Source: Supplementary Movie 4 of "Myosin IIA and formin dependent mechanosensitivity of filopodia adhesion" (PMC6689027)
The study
The authors induce filopodia, thin finger-like cell extensions with an actin core, by overexpressing myosin X in cultured cells, and test what myosin II and formins do in filopodia growth and adhesion to fibronectin.

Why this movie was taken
It belongs to a set comparing different myosin II constructs in Cos-7 cells (monkey fibroblast-like cells), which have no myosin IIA of their own but do express IIB and IIC. This live cell, on fibronectin-coated glass, expresses mApple-myosin X (red), a motor protein already known to collect at filopodia tips, and GFP-myosin IIA N93K (green), a mutant heavy chain with reduced ATPase and motor activity that still binds actin filaments. Actin and the cell membrane are not shown as separate colours. Single panel, structured illumination microscopy. The printed clock, read as min:s, runs from 00:00 to 04:05; 50 frames, so about 5 s apart. Scale bar 2 µm.

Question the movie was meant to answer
Where is the mutant myosin IIA found relative to the filopodia marked by myosin X, and how do both signals behave over time?

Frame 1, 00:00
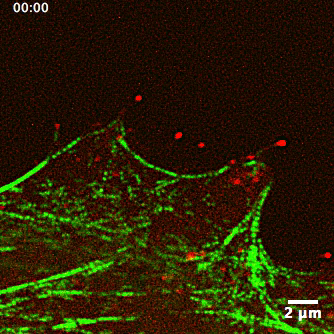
This Cos-7 cell supports its edge with actomyosin bundles and extends filopodia from it. In other cells, myosin X walks along the parallel actin bundle of each filopodium toward the barbed ends and gathers at the tip, where it can carry integrins that bind fibronectin. Myosin II assembles into bipolar filaments that pull on actin. The N93K heavy chain was chosen as motor-impaired, so the movie probes whether actin binding and filament assembly suffice to place IIA near filopodia. A later preprint, however, finds ATPase close to wild type, actin sliding only modestly slower, and more stable filaments [PMC12139846]. Endogenous IIB and IIC could also co-assemble with it.

The mutant has already built an extensive array: beaded, near-periodic puncta, probably filament stacks, line the concave edge arcs and the inner stress-fibre-like bundles, converging at the protruding corners. Myosin X forms compact spots about 1.5–2.5 µm beyond the edge, most likely filopodia tips, although their shafts are largely unlabelled; faint myosin X trails link one tip to each corner. Mutant IIA is absent from the tips, but short segments lie at the base of the right-hand corner filopodium and just behind the leftmost tip. Myosin X clusters within the right-hand corner may be nascent or withdrawn filopodia; one frame cannot tell.

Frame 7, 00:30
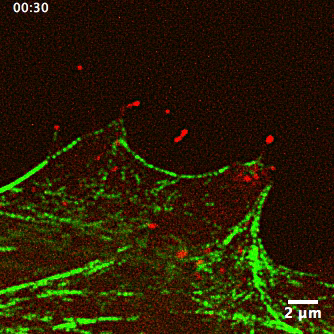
The cell is launching filopodia while its contractile scaffold stays put. Two new myosin X spots emerge near the left-hand corner. The first leaves the edge arc roughly 2 µm from the corner, on the side of the leftmost filopodium, where a faint myosin X streak had lain on the edge; it travels about 3 µm outward in 15 s, slowing slightly. The second leaves the concave side of the corner and covers about 2 µm in 10 s. Roughly 0.2 µm/s fits very fast elongation with myosin X riding the growing tip, but with unlabelled shafts, myosin X could instead be moving along existing filopodia. Neither spot carries detectable mutant IIA.

Established tips stay mobile, so they are probably weakly attached. One of the two tips over the concave edge sweeps more than 1 µm in 5 s and then draws close to its neighbour, while the right-hand corner filopodium pivots and shortens slightly.

Mutant IIA persists at that filopodium's base and behind the nearly stationary leftmost tip. Edge arcs and thick bundles barely change, consistent with stably assembled filaments, while some smaller interior puncta rearrange.

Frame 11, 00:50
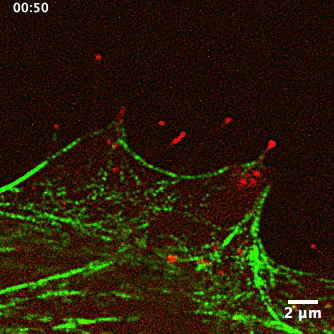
Filopodia now behave as flexible, often unanchored probes, while the mutant IIA scaffold along the edge holds still. At the left-hand corner, the myosin X tip that had reached out to the right leaves that position within 5 s, and only a dim stub remains at the corner, so this filopodium probably retracted or swung back. The outermost tip moves about 1 µm, nearly fades, then returns, and another appears abruptly about 3 µm beyond the concave edge. Both suggest tips waving in and out of focus, which weakens the earlier reading of such displacements as pure elongation.

The right-hand corner filopodium keeps its length while a continuous myosin X trail comes to link its tip to the mutant IIA at its base, so the two proteins occupy opposite ends of one shaft. Inside the cell, a myosin X spot travels about 1.2 µm toward this corner in 5 s, then slows and is lost near the cluster. It could be a dorsal filopodium or transported myosin X.

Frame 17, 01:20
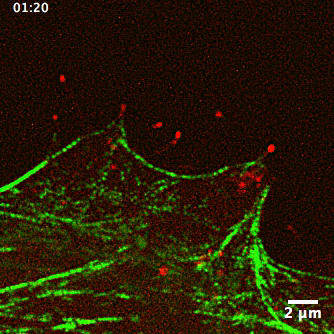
The long filopodium beside the left-hand corner swings and begins to shorten. Its myosin X tip vanishes briefly at 01:00, probably out of focus, then travels almost 3 µm sideways toward the leftmost filopodium. A very faint myosin X trail runs from the tip to the flank edge about 2 µm from the corner, so its base probably lies there; tip-to-base distance falls from about 5 to 4 µm. A free tip pivoting on an anchored base fits this best, with tilt possibly adding to the apparent shortening.

The leftmost filopodium behaves differently: its tip advances about 0.6 µm in small, steady steps, consistent with slow elongation. The short mutant IIA segment stays put, so the gap behind the tip roughly doubles. This IIA therefore marks the base or proximal shaft and does not travel with myosin X.

Over the concave edge, faint curved myosin X trails run from tips toward the cell, supporting their identity as filopodia. One elongated streak resolves into a compact tip and a small trailing bead, and the trail on the right-hand corner filopodium dims, as shaft myosin X thins or leaves focus. Mutant IIA stays in its edge arcs and at that filopodium's base.

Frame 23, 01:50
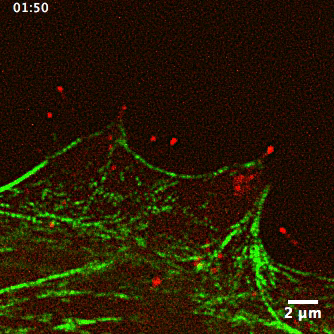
Filopodia over the concave edge are probably retracting. The left tip of the pair moves about 0.9 µm and its neighbour about 0.5 µm toward the cell. A third tip darts about 1.5 µm sideways in 5 s, then is gone by 01:35, having withdrawn or left focus.

At the right-hand corner, mutant IIA now appears to enter the shaft. An IIA punctum lies about 0.6 µm from the base at 01:30 and about 0.8 µm out by 01:45, just behind a myosin X tip that holds still. It may be moving tipward, or another IIA filament may be coming into focus.

Beside the lower right flank, myosin X shows up as a streak almost 2 µm long at 01:30, then by 01:45 forms a compact tip with a fading shaft, while the tip shifts well under 1 µm. Myosin X may be walking tipward along an existing filopodium, although tilt into the focal plane could look similar. This shaft carries no detectable mutant IIA.

The long left filopodium shortens a little more, and its trail becomes clearer, still pointing to the flank edge rather than to the left-hand corner. Mutant IIA remains in its arcs and, dimly, behind the leftmost tip; some interior puncta align into a row behind the left-hand corner.

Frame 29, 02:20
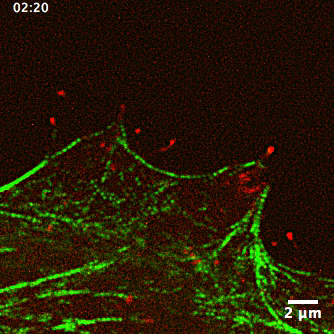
Mutant IIA now reaches a filopodium tip. At the right-hand corner a discrete IIA punctum, clear from 02:05, sits about 1.1 µm from the base, overlapping the cellward side of the myosin X cluster, with a dark gap between it and the IIA at the base. Equally bright myosin X tips elsewhere show no such IIA, so this is unlikely to be signal leaking between channels.

Other filopodia hold, swing or shorten individually over a scaffold that barely moves. The leftmost filopodium holds for about 25 s, then its tip drops roughly 0.4 µm in 5 s toward its stationary IIA segment; retraction or tilt could both explain this. Over the concave edge, the left tip travels about 1.1 µm toward the left-hand corner without nearing the edge; its neighbour stays put and regains a curved myosin X trail. The retraction suggested earlier was therefore not sustained. Beside the lower right flank, the tip slips about 0.5–0.6 µm, mostly in the first 15 s, then nearly stops.

Inside the cell, a large myosin X spot moves nearly 3 µm rearward by 02:10, dimming, then by 02:20 has reversed about 1.3 µm forward. That argues against simple actin flow; a swinging dorsal filopodium or transported myosin X is likelier.

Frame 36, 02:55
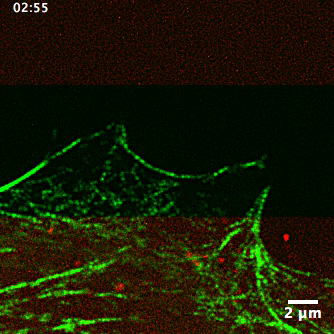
Filopodia now shorten and turn over individually while the edge scaffold persists. At the right-hand corner, the myosin X tip slips back about 0.4 µm by 02:40, and the mutant IIA punctum at this tip retreats with it, the two staying together. A second myosin X spot sits about 1.3 µm beyond by 02:40; by 02:50 its trail bends toward the lower horn of the corner, so it is most likely a separate filopodium.

The long left filopodium is withdrawing: its tip moves about 1.3 µm toward the cell by 02:50, speeding up, while the leftmost holds. At the left-hand corner, a tip reaches out about 1.5 µm in 5 s but is soon lost. The left tip over the concave edge fades, dips toward the edge and is lost by 02:45; its neighbour stays, and a new tip emerges near the right-hand end of this arc at 02:35. The interior spot moves forward, then back.

At 02:55, myosin X is missing across a sharp-edged band, an acquisition dropout, so most tip fates there are unknown. Mutant IIA is still visible in the arcs, behind the leftmost tip and as the short projection at the right-hand corner, which confirms that this IIA signal does not come from myosin X.

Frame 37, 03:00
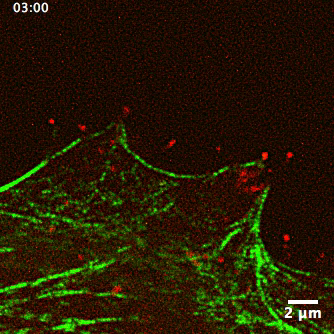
The filopodia system survives the dropout essentially unchanged: myosin X is back at several tips around both corners and over the concave edge, so the blank band at 02:55 was not a collapse. The long left filopodium has probably continued to retract. The only candidate for its tip is a spot now less than 1 µm from the flank edge, close to its inferred base and in line with its earlier path, although the missing frame leaves the match unproven.

At the right-hand corner, the nearer myosin X spot still overlaps the mutant IIA punctum, now so close to the base that the two almost join. The outer spot lies about 1.6 µm farther out, compared with roughly 1.3 µm earlier, and this growing gap fits two separate filopodia. The IIA is here because the filopodium carrying it has shortened, bringing its tip and base together.

The leftmost tip remains ahead of its IIA segment. The young tip near the right-hand end of the concave arc moves farther from the edge. Beside the lower right flank, the tip holds position, consistent with a pause or attachment. Edge arcs stay fixed.

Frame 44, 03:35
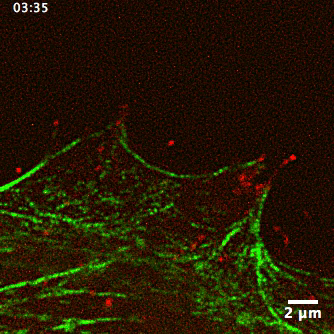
The right-hand corner clearly bears two filopodia with different fates. As the nearer myosin X spot dims and slips back onto the concave arc's end, its mutant IIA punctum merges with the base, and the IIA projection is undetectable by 03:30, more than the gradual dimming of the arc itself. The outer spot stretches into a tip with a trailing bead and a faint trail to the lower horn, about 2.5 µm away. Its base probably lies beside the end of the flank IIA arc, where myosin X also clusters; its shaft carries no detectable IIA.

Over the concave edge, the older tip holds. The tip that emerged near the right-hand end of the arc sweeps about 1.7 µm along the edge in 15 s, drops back as far in the next 5 s and is lost by 03:25, a complete short filopodium cycle. The remnant of the long left filopodium also fades beside the edge.

Beside the lower right flank, the pause ends at 03:15: the tip swings about 0.8 µm toward the flank arc, away from its own base, and its myosin X then spreads back along a bending shaft. Nearby, another myosin X spot shoots out about 2.8 µm in 10 s and dims.

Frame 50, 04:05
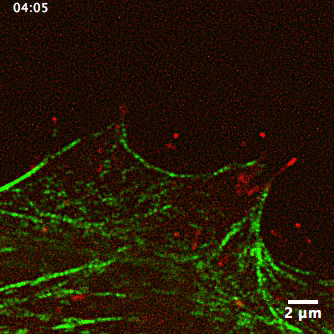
A filopodium appears to regrow after losing its IIA projection. At the right-hand corner, the nearer myosin X spot leaves the end of the concave edge arc, advances about 0.8 µm by 03:45 and more than 1 µm in the next 5 s, then stalls and slips back slightly. This probably reflects renewed elongation, although tilt or myosin X moving along an unseen shaft could contribute. Mutant IIA remains in the arc behind it, but none is detected along its path or at its tip. The outer filopodium holds while its tip and bead merge into a streak with a trail to the lower horn.

Over the concave edge, the tip moves outward about 0.5 µm, leaving a dim bead. Beside the lower right flank, the bent filopodium keeps only weak myosin X at its tip; the compact spot that brightens about 2 µm away by 03:50 belongs to the other filopodium, which launched there at about 03:10 and then dimmed.

Throughout, myosin X marks mobile tips, while mutant IIA occupies stable arcs and some bases and, for about a minute, one tip. The N93K protein supports this placement, possibly helped by endogenous IIB or IIC, but whether low motor activity is what permits it cannot be read from this cell.

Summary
This Cos-7 cell combines a lasting actomyosin scaffold with restless filopodia. Mutant IIA decorates the concave edge arcs and inner bundles from 00:00 to 04:05 with little displacement, while finer interior puncta rearrange. Myosin X concentrates at probable filopodia tips, usually 1–5 µm from the edge, and occasionally reveals shafts.

One filopodium shows a nearly complete life cycle. It launches by 00:15 from the flank edge about 2 µm from the left-hand corner, reaches roughly 5 µm by 00:50, swings almost 3 µm sideways by 01:20, then shortens until its probable tip is back beside the edge at 03:00. The leftmost filopodium instead advances slowly, then draws back slightly by 02:20, above a stationary IIA segment. At the right-hand corner, one filopodium shortens by 02:40 and extends again from 03:35 to about 03:50, while a second, visible from 02:40, arises from the lower horn. Tips over the concave edge and beside the right flank swing, vanish and are replaced.

Myosin X is missing from a band at 02:55, an acquisition dropout. Shafts and membrane are mostly unseen, so growth, tilt and myosin X transport often cannot be separated.

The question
The movie answers the question clearly for position and partly for dynamics. Mutant IIA lies mainly in edge arcs, inner bundles and at the base or proximal shaft of some filopodia, while myosin X marks the tips. At 00:00 and 00:50 the two occupy opposite ends of the right-hand corner filopodium, and the leftmost IIA segment stays in place despite tip movement. There is one exception: at the right-hand corner, a discrete IIA punctum overlaps the myosin X tip from about 02:05, retreats with it and rejoins the base by about 03:15. No other tip carries detectable IIA. The N93K protein can therefore take up basal positions, but endogenous IIB or IIC may help, and a later preprint finds its motor activity only modestly reduced [PMC12139846]. Without a control cell the movie cannot show what the mutation changes.

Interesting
1. The IIA punctum at the right-hand corner lies about 0.6 µm from the base at 01:30 and about 1.1 µm at 02:05, while the tip holds still, then returns with the retracting tip. Residual motor activity could carry an IIA filament toward the barbed ends, or a second filament could have come into focus; I am confident of the tip position, not of the transport. The leftmost segment, roughly 1 µm outside the edge, never does this. Faster volumetric imaging with actin and membrane labels, compared with wild-type IIA and a mutant proven not to move actin, would test it.

2. The edge arcs keep their concave shape throughout. Mutant IIA that retains some contractility, endogenous IIB or IIC, or the longer-lived N93K filaments reported elsewhere [PMC12139846] could each maintain them. I am confident of the stability, not the cause. Laser cutting would measure tension; IIB/IIC depletion, with wild-type IIA for comparison, would identify contributors.

3. Myosin X clusters persist in the IIA-poor right-hand corner, while other interior spots move up to 3 µm, sometimes reversing. The clusters might be a reservoir, adhesion-linked assemblies or dorsal filopodia; confidence is low. Fast volumetric imaging with actin, paxillin and membrane markers, and photoactivation of corner myosin X, would distinguish these.

